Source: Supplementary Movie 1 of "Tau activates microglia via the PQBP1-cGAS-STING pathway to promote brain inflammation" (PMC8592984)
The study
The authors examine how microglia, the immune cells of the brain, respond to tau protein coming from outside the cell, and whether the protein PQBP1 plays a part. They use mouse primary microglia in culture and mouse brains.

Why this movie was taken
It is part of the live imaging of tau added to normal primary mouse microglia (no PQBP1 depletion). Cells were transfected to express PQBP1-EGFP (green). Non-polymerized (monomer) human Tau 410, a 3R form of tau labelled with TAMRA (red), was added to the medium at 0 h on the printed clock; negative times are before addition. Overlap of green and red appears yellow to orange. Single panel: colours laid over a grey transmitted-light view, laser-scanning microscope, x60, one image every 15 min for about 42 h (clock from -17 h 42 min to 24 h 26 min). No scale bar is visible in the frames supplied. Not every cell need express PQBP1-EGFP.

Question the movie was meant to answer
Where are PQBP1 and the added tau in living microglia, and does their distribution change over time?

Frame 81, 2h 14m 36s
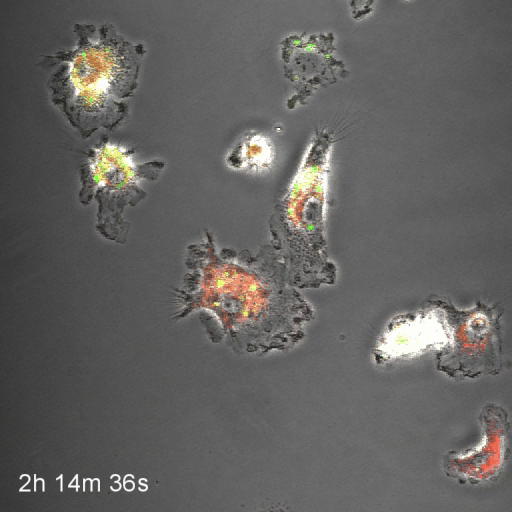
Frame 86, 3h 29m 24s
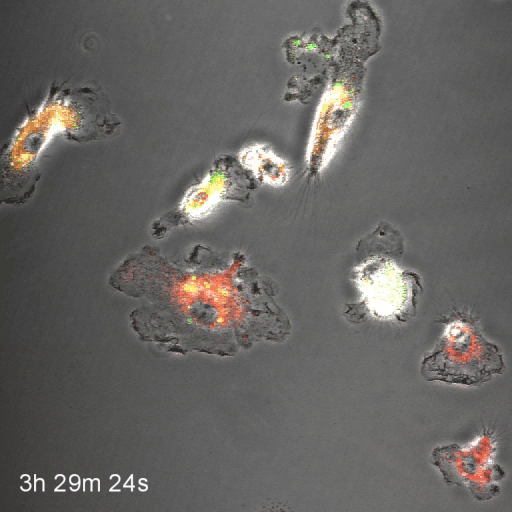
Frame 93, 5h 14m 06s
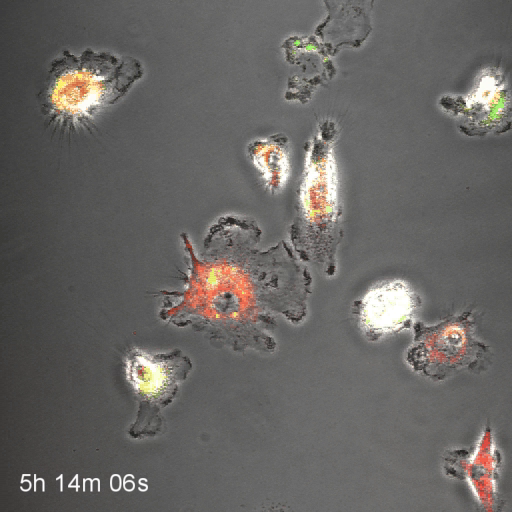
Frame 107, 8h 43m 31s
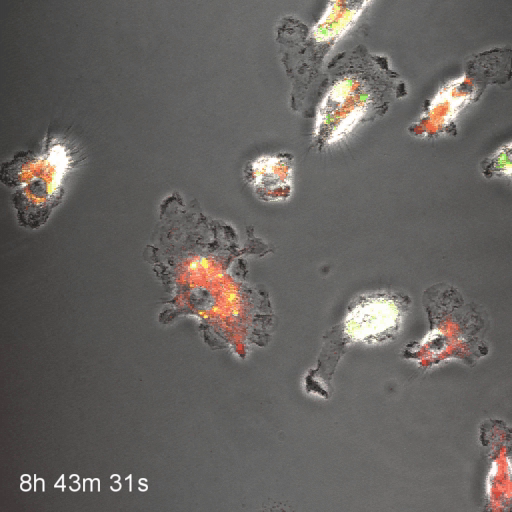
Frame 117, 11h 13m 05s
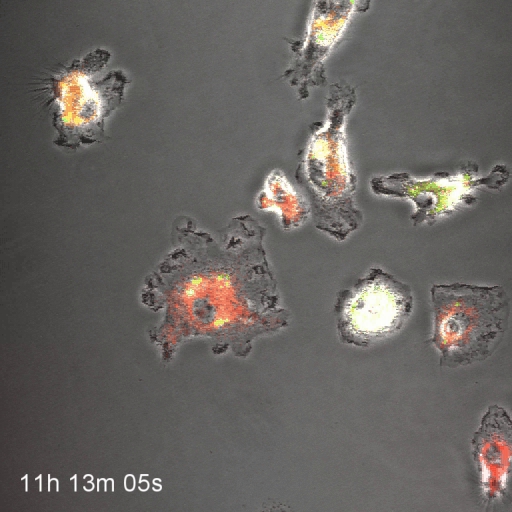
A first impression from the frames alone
A small TAMRA-bearing body lies between a tau-rich cell and a tau-poor neighbour: possible tau hand-over. Seen: at about 7h 14m a compact TAMRA body lies at processes from the granule-packed cell, separated from the main tau store of the tau-rich cell. Much later (frames 162-164) the granule-packed cell has TAMRA specks at its margin, unlike the signal in its body. Inference: microglia may pass on or nibble tau-loaded cytoplasm as well as take up soluble tau. Established: cultured cells can exchange organelles by nanotubes, vesicles or trogocytosis. Alternatives are a thin arm of the tau-rich cell, its retraction debris, or a captured free particle. I see it in one sampled frame, and the later specks are not shown to come from it.

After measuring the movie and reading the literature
One red speck between cells, no hand-over shown
A small tau-labelled body sits between two microglia in one frame, but red bodies of several ordinary kinds appear in this dish after tau is added, and nothing shows where this one came from or went, so passing of tau between the cells is not shown.

The tests that would show hand-over cannot be run here: the movie is merged, one plane, one image every 15 minutes, and about half of the supposed recipient is saturated.

What is seen is one red body, in one frame, between one pair of microglia. It is well above its surroundings and has no red bridge to either cell. It is not at that place one frame before or after.

Red bodies are not rare once tau is in the dish. The same detector finds none in 72 frames before tau and 19 in the 97 frames from frame 73 on. Sorted by eye, 7 are process tips, 5 lie at cell edges, 1 is an inclusion, 3 float free, 2 sit beside a cell, and one is the body in question. This favours a part of one of the two cells, about 55% in all, over captured debris at about 36%. These figures are judgements.

Measurements disagree with each simple reading. The body's core is brighter in transmitted light than all 7 tips and all 3 free bodies; only some edge bodies and a lamella body at frame 100 are also bright. Free red particles exist, 3 of 27 detections after tau against 0 of 205 before, yet 24 of 27 are not red and Movie 3 has none in 273. In the other movies most hits I viewed are inside or on cells, so they do not repeat the finding.

The strongest point for hand-over is that a bright, red-rimmed body lay in the tau-rich cell's lamella at frame 100 and is not seen there at 101. It is about 58 pixels away and less red, so identity is untested. Against hand-over, the neighbour's readable red began rising soon after tau and has no step at frame 101, and its margin showed red by frames 80-89. The late specks at frames 160-164 therefore need no transfer. I put hand-over at about 8%.

The paper does not report it. Fig. 2c shows this field but not this time; Fig. 6e and Supplementary Fig. 9d show no transfer that I could see, and the legends and searched text mention none between microglia. The nearest paper I opened already shows microglia passing alpha-synuclein fibrils by time-lapse and measured tau fibril exchange at a lower rate (PMC8527836). Nothing shown here is new. Washed, tau-loaded donors with dyed recipients, imaged each minute in z, would decide it.

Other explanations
1. Free TAMRA-bearing particle or debris, touched or captured: about 36%. For: free dark particles in this movie: 0 of 205 detections red before tau, 3 of 27 after; detections are per frame, not separate particles. Their values 69, 82 and 37 bracket the target's 70. A Movie 2 particle spot had red 12-17 through frame 73 and 31-83 in frames 74-110, though that is polymerized tau and the spot lost red by frame 120. Against: 24 of 27 free particles are not red; Movie 3 gives 0 of 273 red; the 3 free bodies are darker (core -1 to -15 against +22); no approach is seen.
2. True hand-over or nibbling: about 8%. For: cells are close and touch (frames 81-84, 101-102). A bright red-rimmed body was in the tau-rich cell's lamella one frame earlier and is not seen there in 101; it resembles the target (bright, mottled) but is less red (49 against 72) and about 58 px away. Identity cannot be tested. Against: no step in the recipient (weak because of saturation) and margin red long before.
3. Display or compression artefact: about 1%; 0 pre-tau detections against 19 after.

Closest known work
PMC8527836 (opened), nearest: primary microglia pass alpha-synuclein fibrils to naive microglia by short thick projections (40-60 min) or thin connections, shown by time-lapse; fibrillar tau exchange was also measured (Fig. S2E), at a much lower rate. Same: microglia, added labelled protein, contact. Differs: aggregates, donor-acceptor co-culture and particle tracking; here monomer and one frame. 
PMC13053939 (opened in passages): iPSC-microglia take up monomeric tau by LRP1 and secrete undegraded seed-competent tau, including in vesicles. 
Abstracts only: PMC12002979 (nanotube transfer protocol, neurons and microglia); PMC6504834 and PMC5896171 (monomeric tau entry into astrocytes and neurons). 
Left as new: nothing shown; only an untested possibility for monomeric 3R tau.

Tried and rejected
My first draft put floating debris first. I lowered it: free bodies are only 3 of 19 hits, Movie 3 has none, and the target's bright core does not match them. 
I also dropped the claim that the same class of body repeats in both other movies: most viewed hits are inside or on cells. 
A first particle scan gave no output. A loose detector returned many edge hits and was replaced. The recipient step test has low sensitivity because about half the cell is saturated. Linking the frame-100, 101 and 102 bodies failed: the interval is too long.

